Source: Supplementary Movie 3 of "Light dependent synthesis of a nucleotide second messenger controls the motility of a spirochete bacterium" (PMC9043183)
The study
The authors film swimming of the soil spirochete Leptospira kobayashii under weak and strong light, isolate a transposon mutant (Prd) that moves but does not respond to light, and study a protein they call LprA.

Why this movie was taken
To observe LprA inside cells. Prd mutant cells express LprA joined by a flexible linker to the green fluorescent protein AcGFP1. The printed label reads "1H6 mutant + LkPAAC-AcGFP1"; these are presumably other names for Prd and LprA, but the paper does not say so. Single panel, epifluorescence, 100x oil objective, excitation 460-480 nm, emission 495-540 nm. The signal reports AcGFP1; the blue-green-white colours appear to be a false-colour intensity scale (not stated). White arrows mark cell poles. Recorded at 2 frames per second and replayed at 10 times speed; 20 frames in the file. No clock or scale bar is visible.

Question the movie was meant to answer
Where in the cell is the labelled LprA, and does its distribution change over time?

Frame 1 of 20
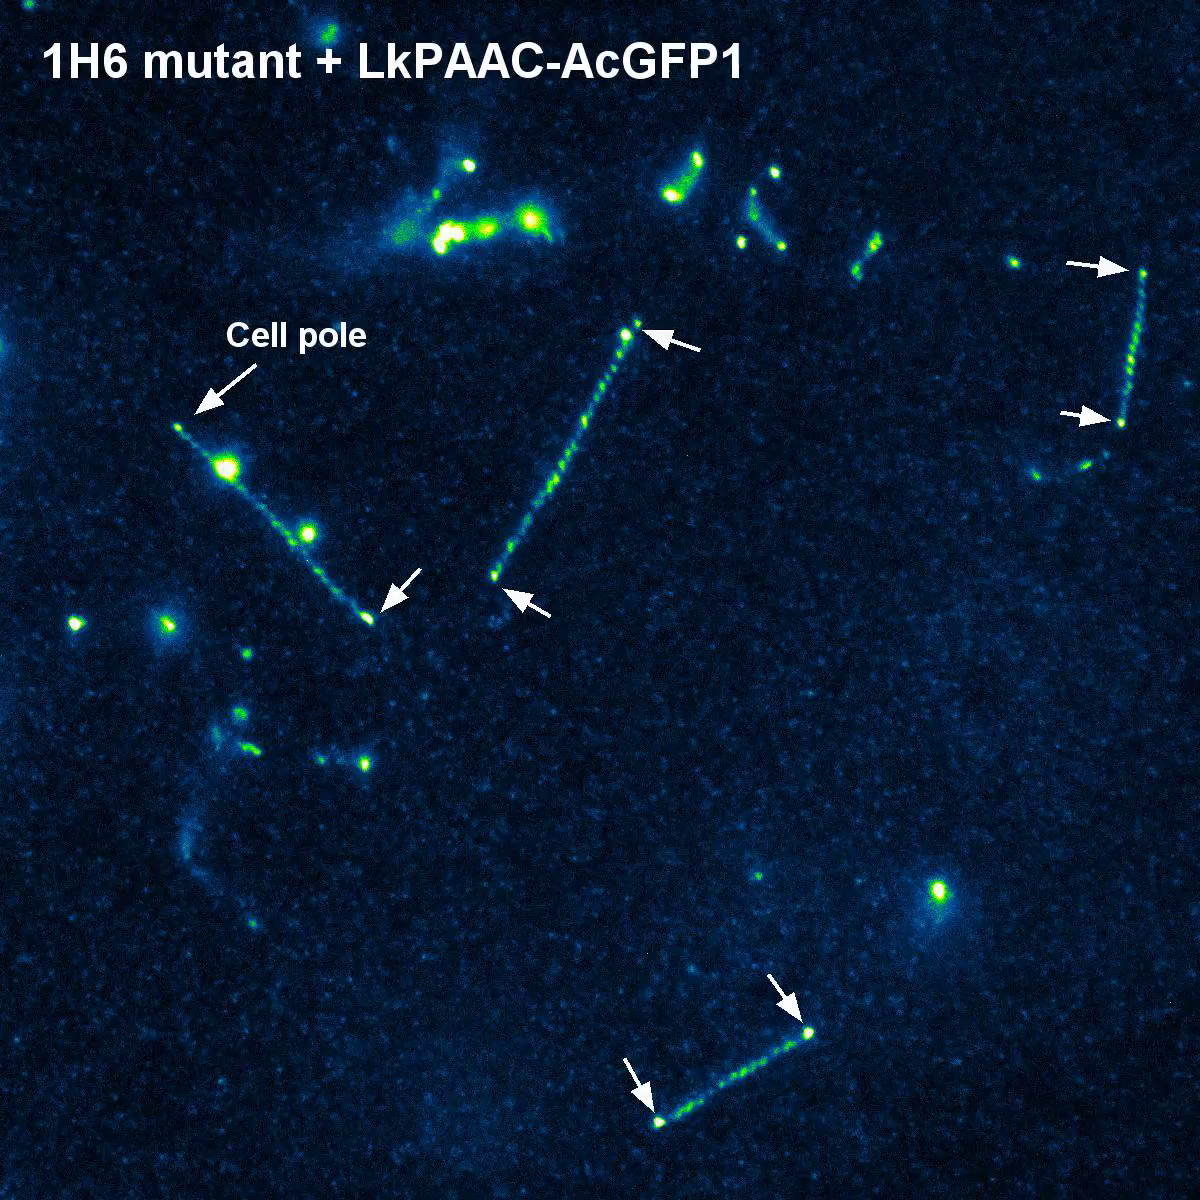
Leptospira is a very thin, coiled spirochete that swims by rotating two periplasmic flagella, one anchored by a motor near each pole. Turning of these motors under the outer sheath rolls and bends the cell body, so coordinating the two ends determines whether the cell travels or rotates in place. The Prd mutant still moves but ignores light. Here it carries LprA fused to AcGFP1, and the printed name "PAAC" suggests a photoactivated adenylate cyclase, which would make cAMP when lit. If so, the blue excitation probably also stimulates the protein being watched. The movie asks whether LprA sits near the motors or throughout the cell, and whether it relocates.

At the start, LprA-AcGFP1 extends along the whole length of the four arrowed cells, with a bright focus at or very near most poles. Between the poles the signal is beaded. LprA may form clusters, but a tightly coiled body carrying evenly spread protein could look similar, as each turn overlaps itself in projection. The large bright spots on and beside the leftmost marked cell are not shared by the other three, so they are probably aggregates or attached material. A single frame cannot show whether the polar foci are stable.

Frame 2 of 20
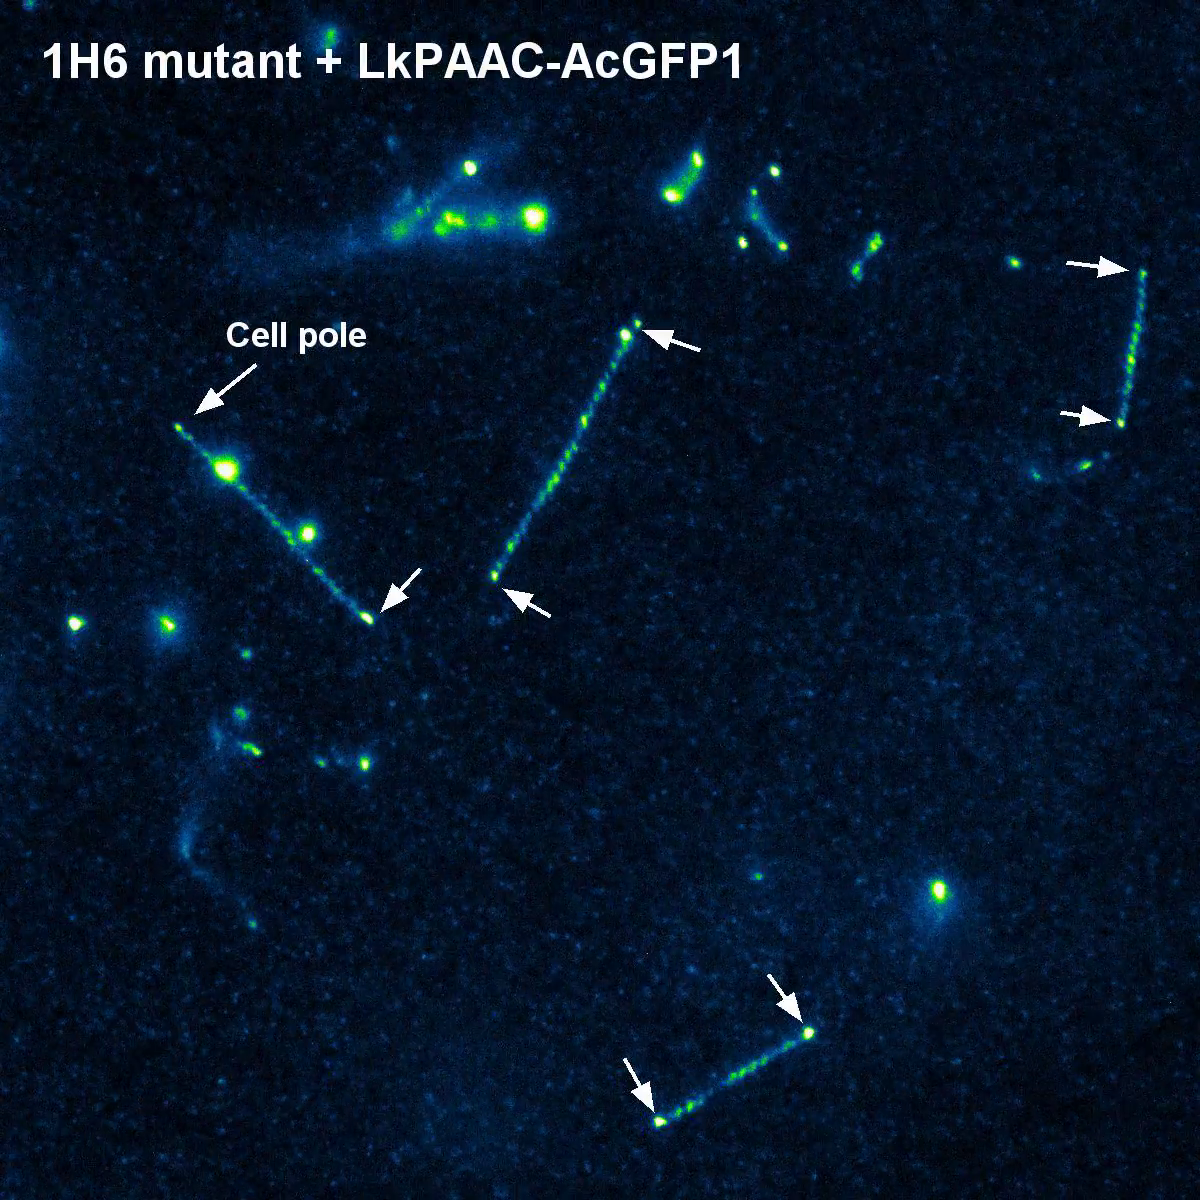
LprA-AcGFP1 keeps its distribution over this half second: the polar foci of all four arrowed cells stay put, including the paired spots at one end of the longest cell, where a brighter focus lies just inside the tip. A freely diffusing cytoplasmic protein would probably spread a micrometre or more in this time, so something probably retains LprA near the poles, although individual molecules could still exchange while each focus looks constant.

The beads between the poles also largely hold their positions. A rolling coiled body would normally shift such beads along its length, so these cells are probably stuck and barely turning. That leaves both clusters and overlapping coils as explanations.

Only the unmarked tangle of cells and bright material near the longest cell rearranges, with its brightest spots changing while neighbours stay fixed. It is probably moving or bending through focus, so this is not evidence that LprA relocates.

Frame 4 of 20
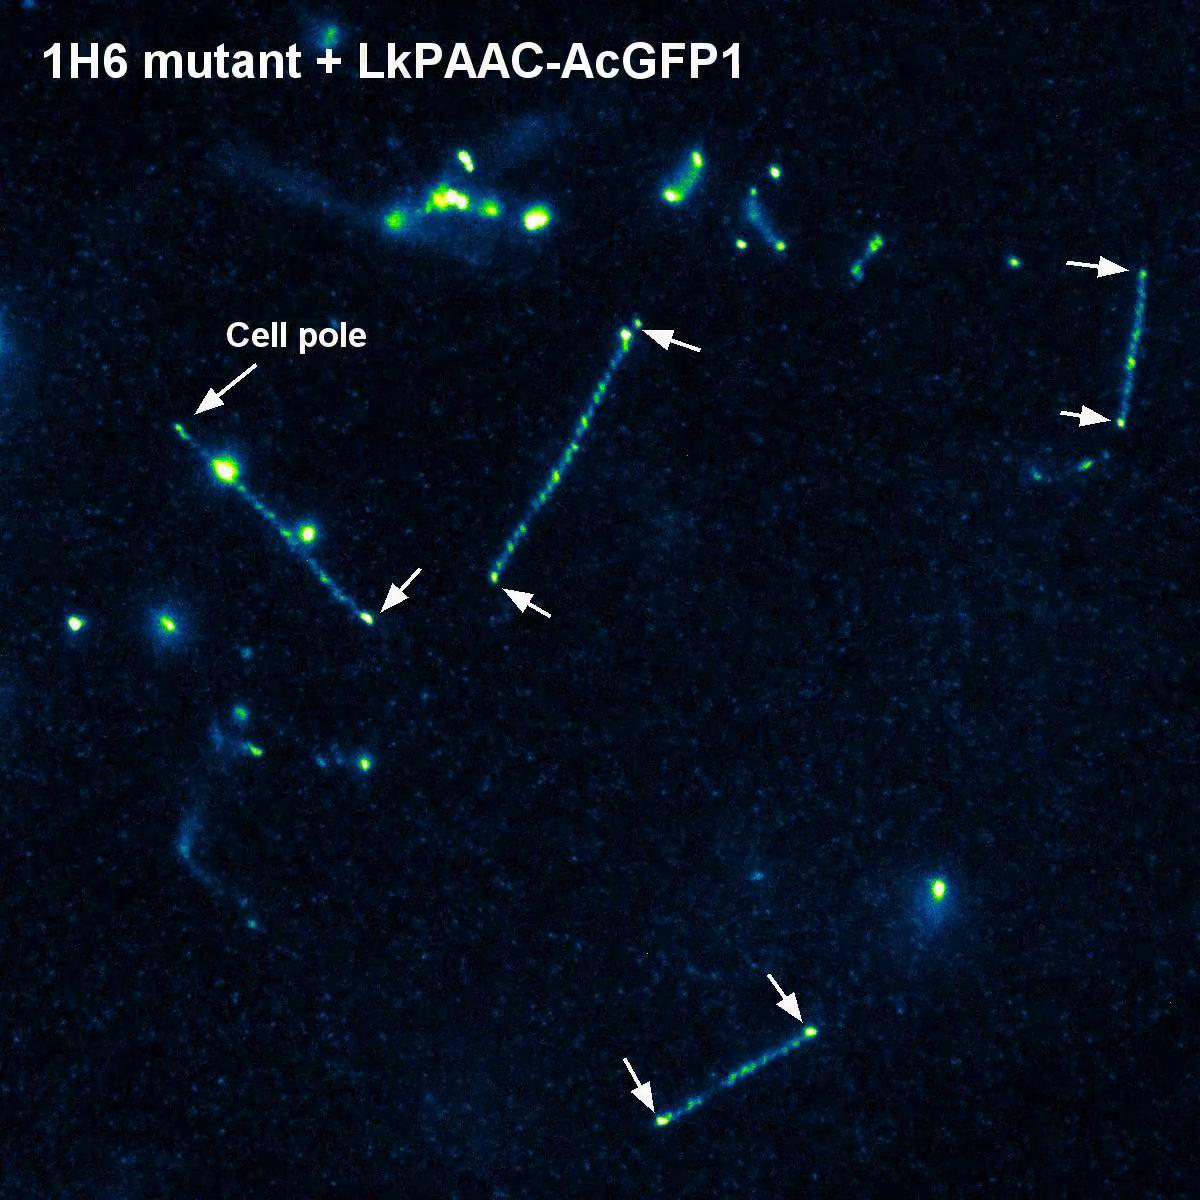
LprA-AcGFP1 stays concentrated at the poles while the signal between them flickers and begins to dim. Over this second every polar focus of the arrowed cells persists. The longest cell's nearly merged mid-body patch separates into discrete beads, and the rightmost cell keeps one strong mid-body bead while others weaken. The overall bead spacing stays in register with earlier frames, so the brightness of individual beads changes more than their positions. That argues against rolling of the coil and leaves mobile LprA or noise in a dim signal.

The lowest cell's body loses about a fifth of its displayed brightness and the rightmost cell's about a tenth, while the background drops by about a third. Bleaching is the simplest cause, so a weaker bead need not mean that LprA has left. The lowest cell also shifts very slightly along its axis, poles and all, which is movement of the whole cell.

In the unmarked tangle, a blurred extension swings to the other side while its brightest end stays nearly in place. This is probably a partly attached cell, perhaps driven by its own flagella, since neighbouring cells barely move.

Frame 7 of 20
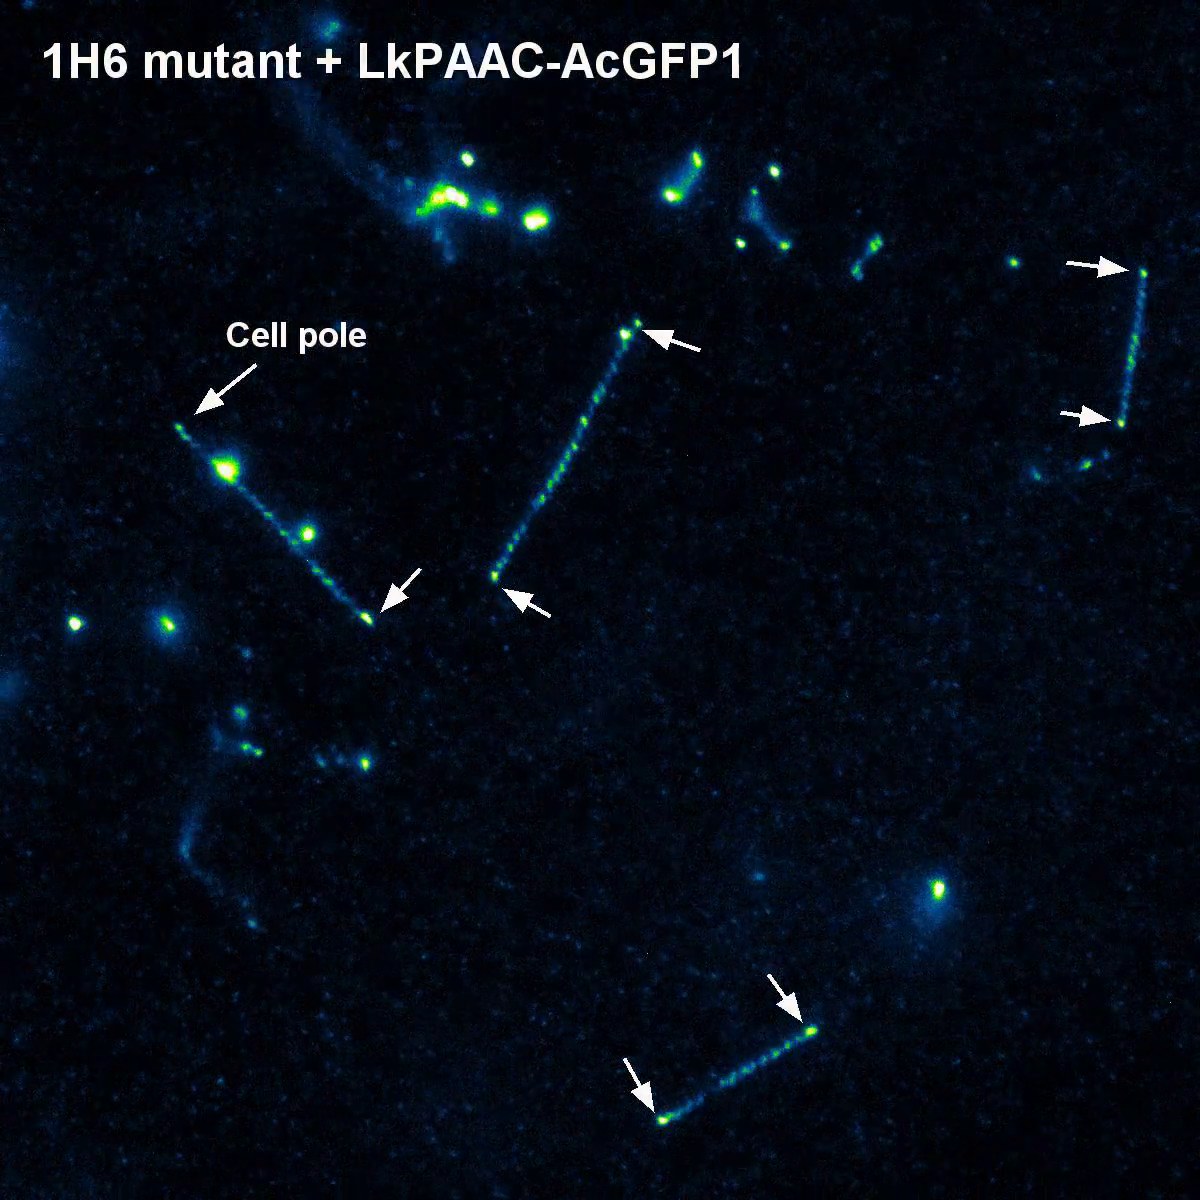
LprA-AcGFP1 remains at the cell ends while its signal along the body dims and flickers on a fixed set of sites. All the polar foci of the arrowed cells hold position for another second and a half, so three seconds of blue excitation in this movie has not visibly driven LprA toward or away from the poles.

The bodies lose roughly another tenth of their displayed brightness, most in the longest and rightmost cells, as continued bleaching would predict. The rightmost cell's strong mid-body bead gives way to several weaker ones, and the merged patch in the lowest cell resolves into a more regular row. The beads share almost the same spacing in all four cells, with about 22 repeats along the longest cell and 13-14 along the two shorter ones. A *Leptospira* body about 10 µm long with a coil pitch near 0.6 µm, as reported for the genus (PMC5892894), would have about 17 turns, so most beads are probably single turns of the coil. The rows keep their register, so the cells are not visibly rolling. Unequal brightness among turns may still reflect uneven or mobile LprA, but no bead can be followed along a cell.

In the tangle, the blurred arm swings progressively and its outer bright spot draws in toward the stationary clump, as expected of a tethered cell bending or rotating.

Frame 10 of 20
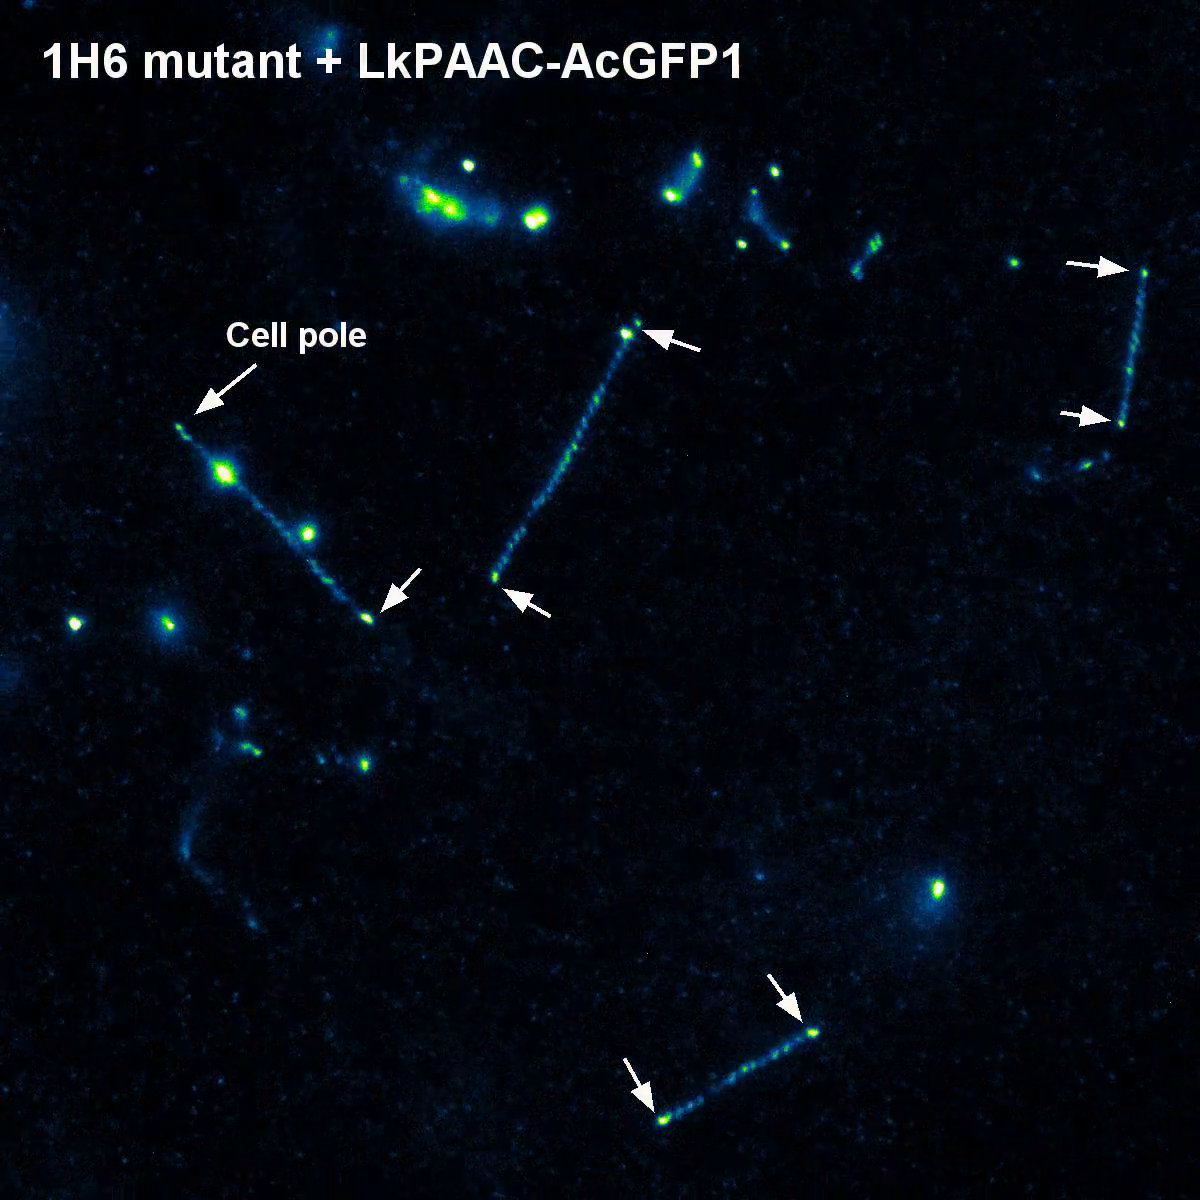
LprA-AcGFP1 stays at the cell poles while the fading that began earlier continues more slowly. All the arrowed polar foci hold position for another second and a half, and none brightens clearly. The bodies lose only a few more percent of their displayed brightness. The longest cell's bead row becomes distinctly less contrasted as one of its brightest turns drops to the level of its neighbours, whereas the lowest cell keeps discrete beads. Photobleaching is the simplest explanation for the general fade, because an unmarked beaded row below the leftmost cell fades too. Several polar foci also dim, by up to about a tenth, including both in the rightmost cell, while the brightest ones are too near the top of the intensity scale to judge. The fading therefore does not show LprA moving from body to poles.

The rightmost cell now keeps one bead nearer the pole beside the unmarked fragment for about a second. That is longer than frame-to-frame flicker and could be a slow LprA cluster, although a coil turn held in focus would look the same.

In the tangle, the sweeping arm disappears within half a second and a blurred, curved mass remains, so the tethered cell probably folded in or left focus.

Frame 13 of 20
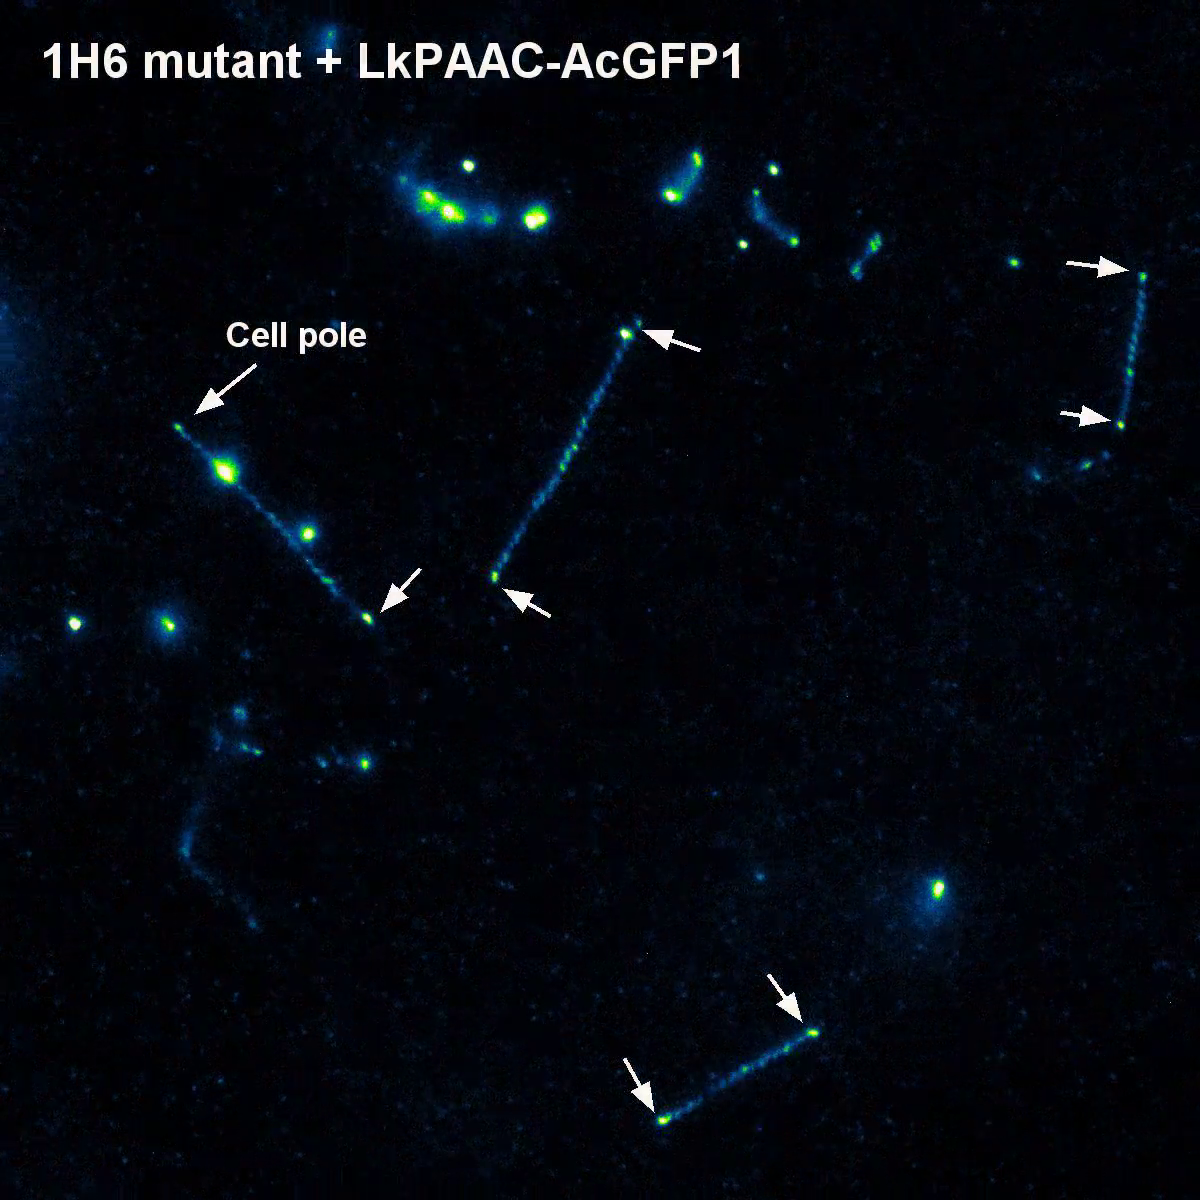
LprA-AcGFP1 keeps its main polar foci through another 1.5 seconds, now six seconds in, so continued blue excitation still produces no visible shift between poles and body. Several main foci dim a little further along with the bodies, which fits bleaching rather than recruitment. Small satellites beside two poles weaken more: the elongated focus at the leftmost cell's labelled pole becomes a compact spot, and the outermost spot of the longest cell's pair loses about a quarter of its displayed brightness but remains visible. Bleaching, a slight tilt of the tip, or loss of a small LprA pool could each explain this.

The rightmost cell's off-centre bead has now held its place for about two and a half seconds, and the leftmost cell keeps a similar bead near its far pole. LprA may therefore be more abundant at certain nearly stationary places along the body, although a coil turn in focus or attached material remains possible.

A short unmarked cell beside the bright clump swings one end slightly while its other end barely moves, probably pivoting on an attachment, so its signal shifts with the whole cell.

